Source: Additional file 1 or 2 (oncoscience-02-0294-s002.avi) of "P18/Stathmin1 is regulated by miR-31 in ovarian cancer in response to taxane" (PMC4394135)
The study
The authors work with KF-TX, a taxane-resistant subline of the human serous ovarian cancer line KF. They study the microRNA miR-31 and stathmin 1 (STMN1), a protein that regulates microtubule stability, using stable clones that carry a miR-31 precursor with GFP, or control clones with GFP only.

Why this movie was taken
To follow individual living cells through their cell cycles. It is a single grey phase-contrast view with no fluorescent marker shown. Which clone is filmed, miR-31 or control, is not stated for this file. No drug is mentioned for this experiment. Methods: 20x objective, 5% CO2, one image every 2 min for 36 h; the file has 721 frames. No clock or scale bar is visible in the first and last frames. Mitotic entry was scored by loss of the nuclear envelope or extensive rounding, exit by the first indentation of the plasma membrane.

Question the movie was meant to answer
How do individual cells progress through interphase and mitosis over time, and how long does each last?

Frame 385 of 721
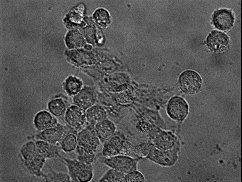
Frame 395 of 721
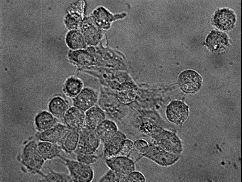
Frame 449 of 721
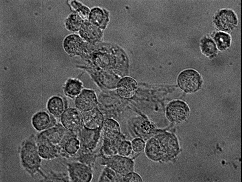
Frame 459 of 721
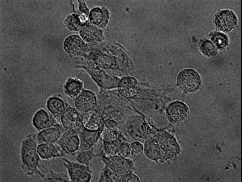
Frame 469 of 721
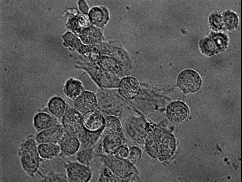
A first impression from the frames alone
A cell stays a smooth sphere for about 366 frames and then apparently divides with whole-surface blebbing. The flat cell rounds within about four frames near 331, stays spherical and tethered until about 697, becomes a lobed blebbing body by 700, and is two rounded cells by 721. Two other mitoses in this field take only about 55-60 frames from loss of the nuclear contour. A checkpoint-held mitosis that finally exits would matter in a taxane-resistant line with microtubule-regulator changes, as no drug is mentioned. Detachment in interphase followed by a normal mitosis is the main alternative.

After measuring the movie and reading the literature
One cell stays round very long before dividing
In a film the authors' figure identifies as drug-resistant ovarian cancer cells carrying extra miR-31, one cell balls up as if to divide, stays round for about half of the film and then splits in two, while eight readable divisions in the control film each take less than a quarter of that time.

Human cells round up to divide and usually stay round for an hour or so. Here one cell of the KF-TX line stays round for half of the movie and then divides. No DNA, spindle or checkpoint marker was filmed, so a checkpoint hold cannot be tested, and there is only one field per clone.

The observation holds. The cell is flat, with nucleus and nucleoli, until about frame 325; it loses its nuclear outline by 329 and is a sphere by 333-335. It keeps a constant radius until 697, contracts at 699, throws out large lobes, and is two bodies with nucleus-like contours by 715-721. Frame jumps, drift and focus do not explain it.

Was it in mitosis? The main rival is a loosened interphase cell. A rounded neighbour shows an obvious nuclear ring, turns granular near 393 and divides near 468; the long-lived sphere never shows such a ring. Its contrast value, 10-14, is far below cells with a clear ring (37-55), but another rounded interphase-like cell reads 17.6 and the measure scatters among known mitoses, so it does not settle the matter. Nuclear loss at rounding and the final division make mitosis the better reading. Blebbing at exit is unremarkable, because control daughters bleb too.

Four of six readable events in this field outlast the longest of eight in the control (82 frames). Two of the four divide (366 and 123 frames) and two are still round at the end (at least 334 and 135). The other two, 75 and 57, fall in the control range. The difference survives dropping this cell (exact p 0.011; 0.0047 with it; 0.042 for completed events only), but it compares two fields, not independent cultures, and only readable cells.

Figure 6C identifies this movie as miR-31 clone #1 and the other as control #1, and marks this cell flat at 00:33 and dividing at 01:09, times that match playback seconds. The paper plots interphase only and cites work in which stathmin loss leaves mitosis unchanged. Supplement pages 2-5 do not show the experiment. My inference is that some of the reported extra time could be mitotic; whether this cell entered the average is not stated.

The miR-31 field also holds more round cells from early on, so poor health is a live alternative cause. Long arrests are well known under antimitotic drugs (PMC3006339). What is left as new is one case with no drug mentioned, and a caution for reading Figure 6D.

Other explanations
1. Interphase detachment followed by a normal mitosis (about 0.15). For: rounded interphase cells are common in this field, and one reads a contrast (17.6) close to the target's. Against: the nuclear outline disappears at rounding and no ring is seen later. Not excluded.
2. Death, with fragments mistaken for daughters (about 0.08). For: violent lobing at 701-705. Against: two compact bodies with nucleus-like contours and subsiding blebs; control divisions look similar. Later death not excluded.
3. Exit by slippage or missegregation after a long mitosis (about 0.3 as manner of exit, compatible with the main reading). No DNA marker; cannot tell.
4. Phototoxicity or a poorly attached, unhealthy field as cause (about 0.35). For: more round cells from early on (about 10-17 detections per frame after the opening frames, against 4-8 in control). Against: late control mitosis in the same protocol is short (611-647).
5. Residual taxane or a line-wide division defect without drug. No drug is mentioned; the control clone of the same line divides fast. S.4 shows miR-31 clone #1 is more taxane sensitive, about 80% viability at 7 nM, so trace drug would hit this clone more; untested, cannot be excluded.
6. Stage jump, focus shift or duplicated frames: rejected.

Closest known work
PMC4394135 (source, opened): marks this cell's start and end in Fig 6C, reports interphase only. Left as new: the cell is round for almost the whole marked interval.
PMC3006339 (nearest independent paper; opened at passages): phase-contrast timing under a kinesin-5 inhibitor, average arrests 12-30 h, all scored cells slip. Same: very long round mitosis. Different: drug-induced, other lines, slippage. Left as new: a single case with no drug mentioned, ending in two bodies.
PMC10312921 (opened at passages): miR-31 at the spindle; INHIBITION delays sea urchin embryos and causes chromosome defects. Opposite perturbation, other organism.
PMC12887411 (abstract only): CWC22 knockdown, long prometaphase and slippage.
PMC7390632 (abstract only): KIF4A with stathmin 1 in abscission, a later step.
PMC9520339, PMC7098889 (abstracts only): arrest and slippage under poisons or checkpoint weakening.
From memory, a lead not tested: stathmin inhibition disturbing spindles and mitotic exit in leukaemia cells; not retrieved in 9 searches.

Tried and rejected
Centre-periphery contrast as proof of mitosis: rejected. A rounded interphase-like cell (17.6) lies near the target (10-14), a cell without nuclear contour reads 23-32, and control mitotic spheres range from -6 to 15. Automated round-cell census: includes rounded interphase cells and broken tracks, not used for durations. Lower-sphere tracking in a check started at the wrong place, repeated in a check. Daughter-size comparison dropped because the fit hit its lower limit. Blebbing as a sign of abnormal exit: rejected. An earlier hand-calculated U (44, p 0.008) was wrong; the computed value is 45, p 0.0047. Frames to hours: left open. Long round cells in dense clusters were not scored, so 6 and 8 are readable events, not all events.

